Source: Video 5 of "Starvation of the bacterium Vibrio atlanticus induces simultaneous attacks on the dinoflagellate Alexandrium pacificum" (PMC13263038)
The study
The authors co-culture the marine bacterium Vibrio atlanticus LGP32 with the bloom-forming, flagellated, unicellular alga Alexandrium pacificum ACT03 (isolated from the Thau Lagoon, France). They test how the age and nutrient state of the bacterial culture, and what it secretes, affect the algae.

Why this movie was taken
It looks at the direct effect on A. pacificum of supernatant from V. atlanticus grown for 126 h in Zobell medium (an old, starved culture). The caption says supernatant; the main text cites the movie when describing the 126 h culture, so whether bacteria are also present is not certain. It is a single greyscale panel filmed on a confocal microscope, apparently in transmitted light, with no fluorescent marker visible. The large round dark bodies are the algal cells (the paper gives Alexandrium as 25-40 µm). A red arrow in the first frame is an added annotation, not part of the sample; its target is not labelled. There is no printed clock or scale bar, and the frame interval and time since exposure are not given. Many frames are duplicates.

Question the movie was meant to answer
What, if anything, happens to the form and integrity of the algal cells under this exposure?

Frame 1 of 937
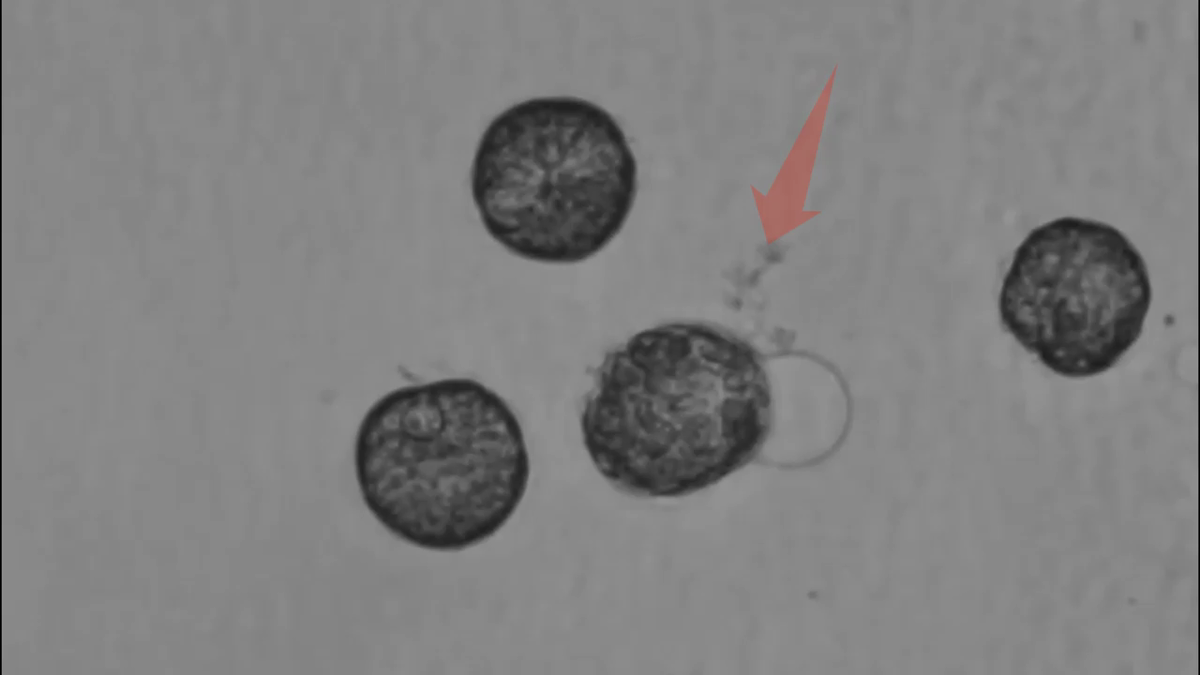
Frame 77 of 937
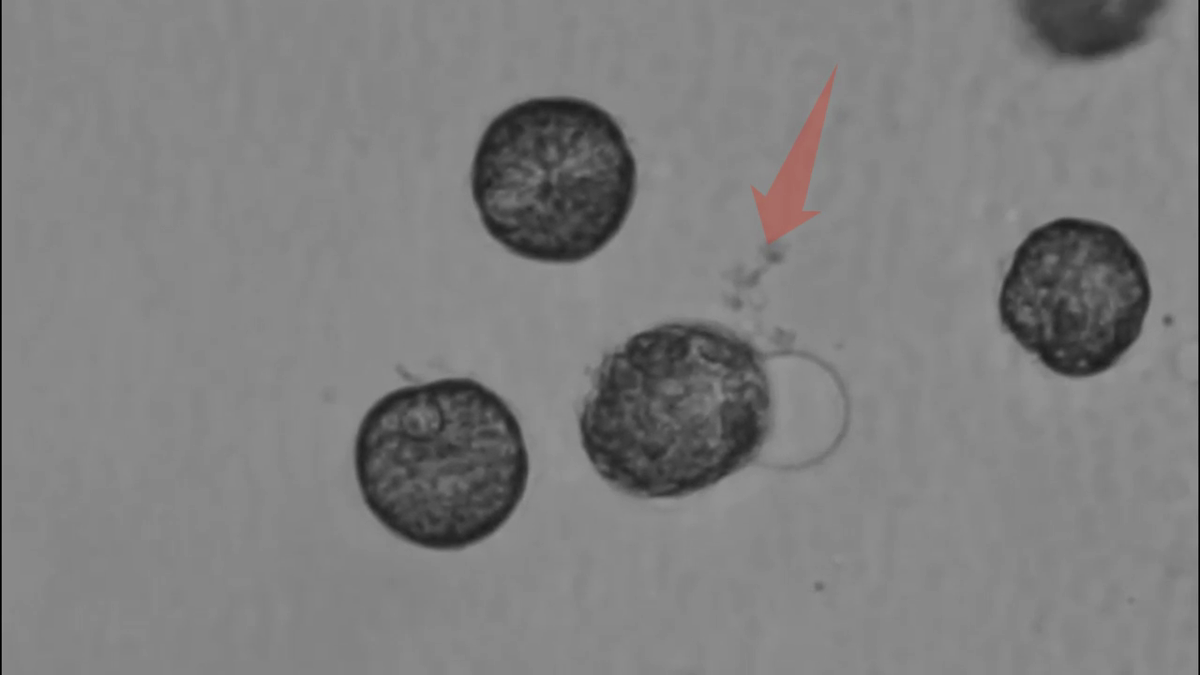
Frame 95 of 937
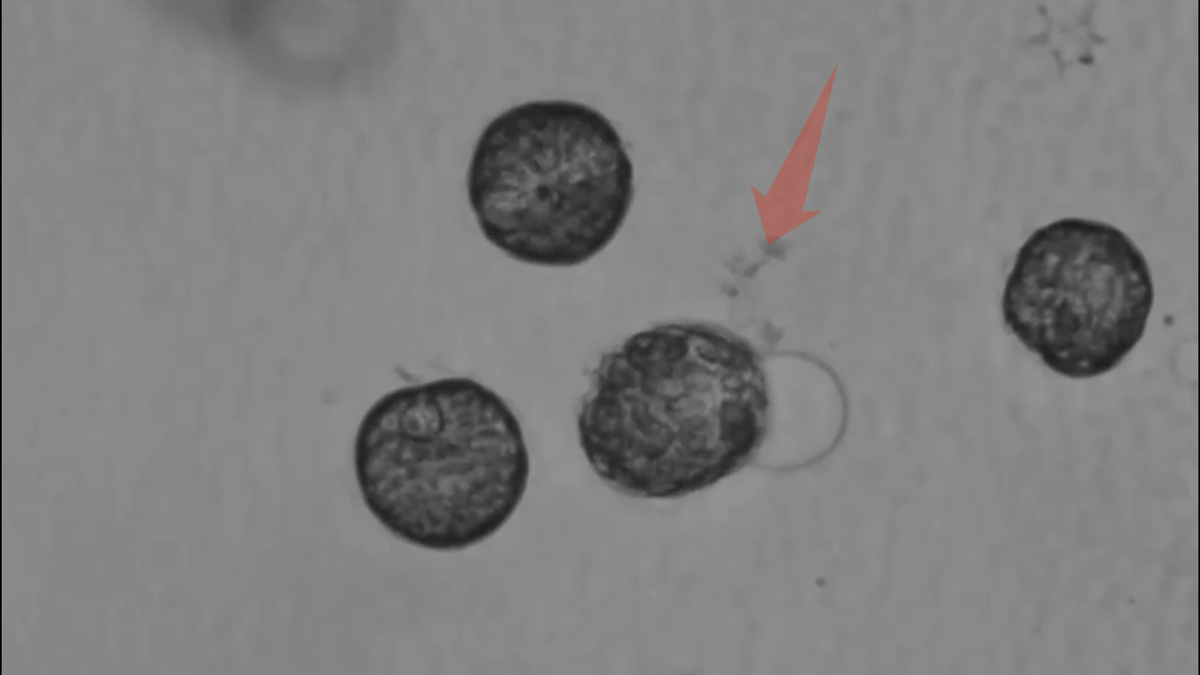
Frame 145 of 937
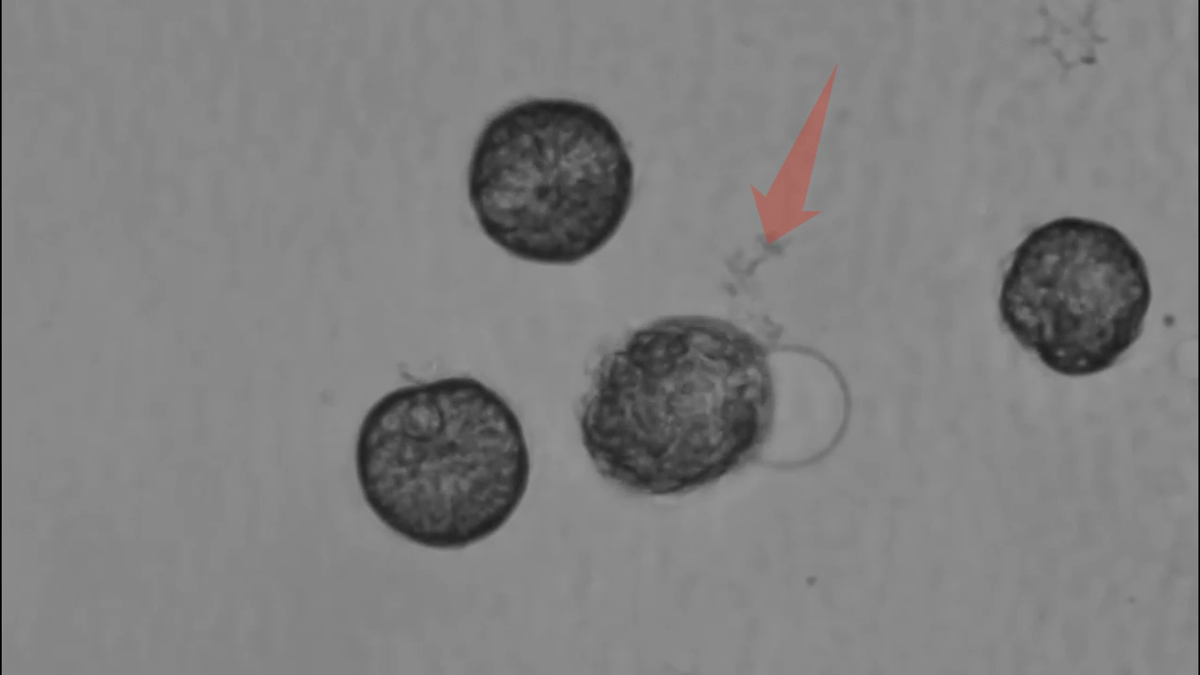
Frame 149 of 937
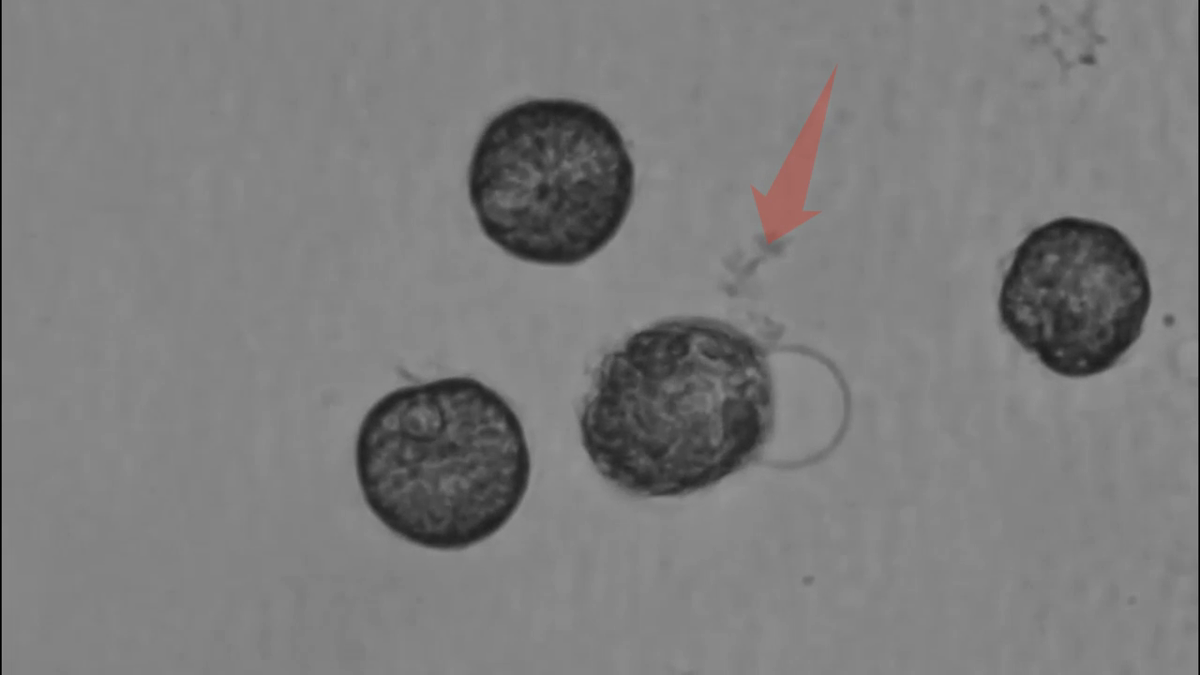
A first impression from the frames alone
Slow swelling, then abrupt yield at one spot beside the bleb instead of rupture of the bleb. Seen: a pale rim widens under the upper margin while the outline enlarges by a few percent. Near frames 219-225 the contents over a pale pocket part, and by 239 a ragged corner protrudes. The thin bleb next to it keeps its size. Inference: water enters against an armoured cortex that fails locally, perhaps along a plate suture or pore region. It is unexpected that the armoured wall gives way while the apparently weaker naked bleb survives. A wall-degrading activity, or a pre-existing wound that also produced the bleb, would fit better than general dissolution of membranes.

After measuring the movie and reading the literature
Poisoned alga bursts beside its bubble, bubble later
In the one alga filmed bursting after exposure to products of an old Vibrio culture, one corner of the cell bulged and suddenly opened beside a clear membrane bubble, while the bubble, which had also been growing, stayed whole and popped only much later in the film.

What cannot be tested comes first: there is one bursting cell, no clock, no z-stack, no plate or membrane stain and no untreated film, so cause and mechanism remain open. None of four other movies shows the sequence.

A dinoflagellate is armoured by cellulose plates in flat sacs beneath its plasma membrane (established knowledge). In this movie one Alexandrium cell already carries a clear bleb when filming starts. The first reader saw it swell, yield at one corner, and keep an unchanged bleb.

The enlargement is real. Outline area grows 5% from frames 1-31 to 189-217, while three of three neighbours stay within about 0.5%. Interior texture expands 3%, against -1% in two controls, with 3 degrees of rotation. At the edge it is one-sided: 12-15 pixels outward beside the bleb, about zero over the opposite half.

The yield is sudden. At frame 221 the corner changes by 5.9 units, against at most 2.7 in earlier swimmer-free frames, with no jump in the mid-body. Larger jumps occur elsewhere in the film, mostly when swimmers pass. Vesicles then protrude by 231-241.

The first account of the bleb fails. Its measured radius rises 7% before the breach, though it also tracks rim width, so focus may contribute. It falls after the breach, enlarges again while the body is open, and its complete rim is lost between 803 and 805. So the seen order is cortex first, bleb much later. The re-enlargement speaks against bleb and body sharing one pressure.

The breach spot was not pristine: debris lies at that corner in what seems the earliest clip. A pre-existing weak or leaking site is my preferred reading (about 50%). Ecdysis-like opening is the main rival (about 25%); PMC9605167 reports theca shedding and destruction in this species under another bacterium. A swimmer crosses as the corner yields, but is still distant at 221. Wall-digesting enzymes are unlikely, since the boiled filtrate below 10 kDa of a 60 h culture stays lytic.

The paper already reports vesicle formation followed by bursting and cites this movie. Fig. 3C1 shows a bleb and a one-pole burst in separate cells; Fig. 3 supplement 1 shows motility only. What remains new is the place and order of failure in one cell: a detail of a known lysis, not a new mechanism.

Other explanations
1. Ecdysis-like opening: theca separates and contents emerge. For: widening pale rim, residual shell, and theca shedding in this species under another bacterium. Against: ragged vesicles emerge, not a rounded protoplast. About 25%.
2. Rotation, tilt or focus as the main source of the apparent pre-breach swelling. For: no z-stack, 3 deg rotation, bleb radius correlates with rim width. Against: interior strain +3% against -1% in two controls; equal radius growth in three arcs. About 12% for the bulge; about 2% for the yield itself.
3. Swimmer as mechanical trigger. For: one crosses at 221-243, as the corner yields. Against: at 221 it is roughly 270 px away; the swimmer of frames 79-95 caused no breach. n = 1 coincidence. About 10%.
4. Wall-degrading enzyme (first reader). Against: lytic activity of the 60 h supernatant passes 10 kDa and survives 100 C for 30 min, so the authors think enzymes unlikely; not tested on the 126 h material. About 3%.

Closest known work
PMC13263038 (source, opened): nearest; same event, vesicle then burst; lacks site, one-sided bulge and the late loss of the bleb. PMC9605167 (opened): Bacillus subtilis S3 on A. pacificum; cells shed theca, about 45% destroyed during shedding, over hours in fixed-time images; no bleb or single-cell breach in the passages found. PMC9024950 (opened): Shewanella Y1 filtrate on A. pacificum, oxidative membrane damage and rupture; no breach site found. PMC3953379 (opened): Vibrio BS02 palmitoleic acid on A. tamarense; shrinkage and wrinkling, opposite in sign; cites swelling then collapse under amino acids. PMC10150927 (opened): cell rupture by Pseudomonas Ps3 in other dinoflagellates; no site. PMC9959387 (search abstract only): amphiesma and ecdysis. Left as new: only the order and place of failure in one cell.

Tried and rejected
First bleb fit collapsed to zero radius; discarded, refitted. Debris template jumped to another object as a swimmer passed; later coordinates unused. Outline at 60 deg after 231 unreliable because vesicles break the edge. Unfiltered corner trace was dominated by swimmers in earlier frames (99th percentile 20.5); repeated with high-pass filter and swimmer frames removed. Shared-compartment idea dropped. Bleb radius not converted to volume because it correlates with rim width, r = 0.63 before and 0.74 after the breach. No real-time scale claimed.

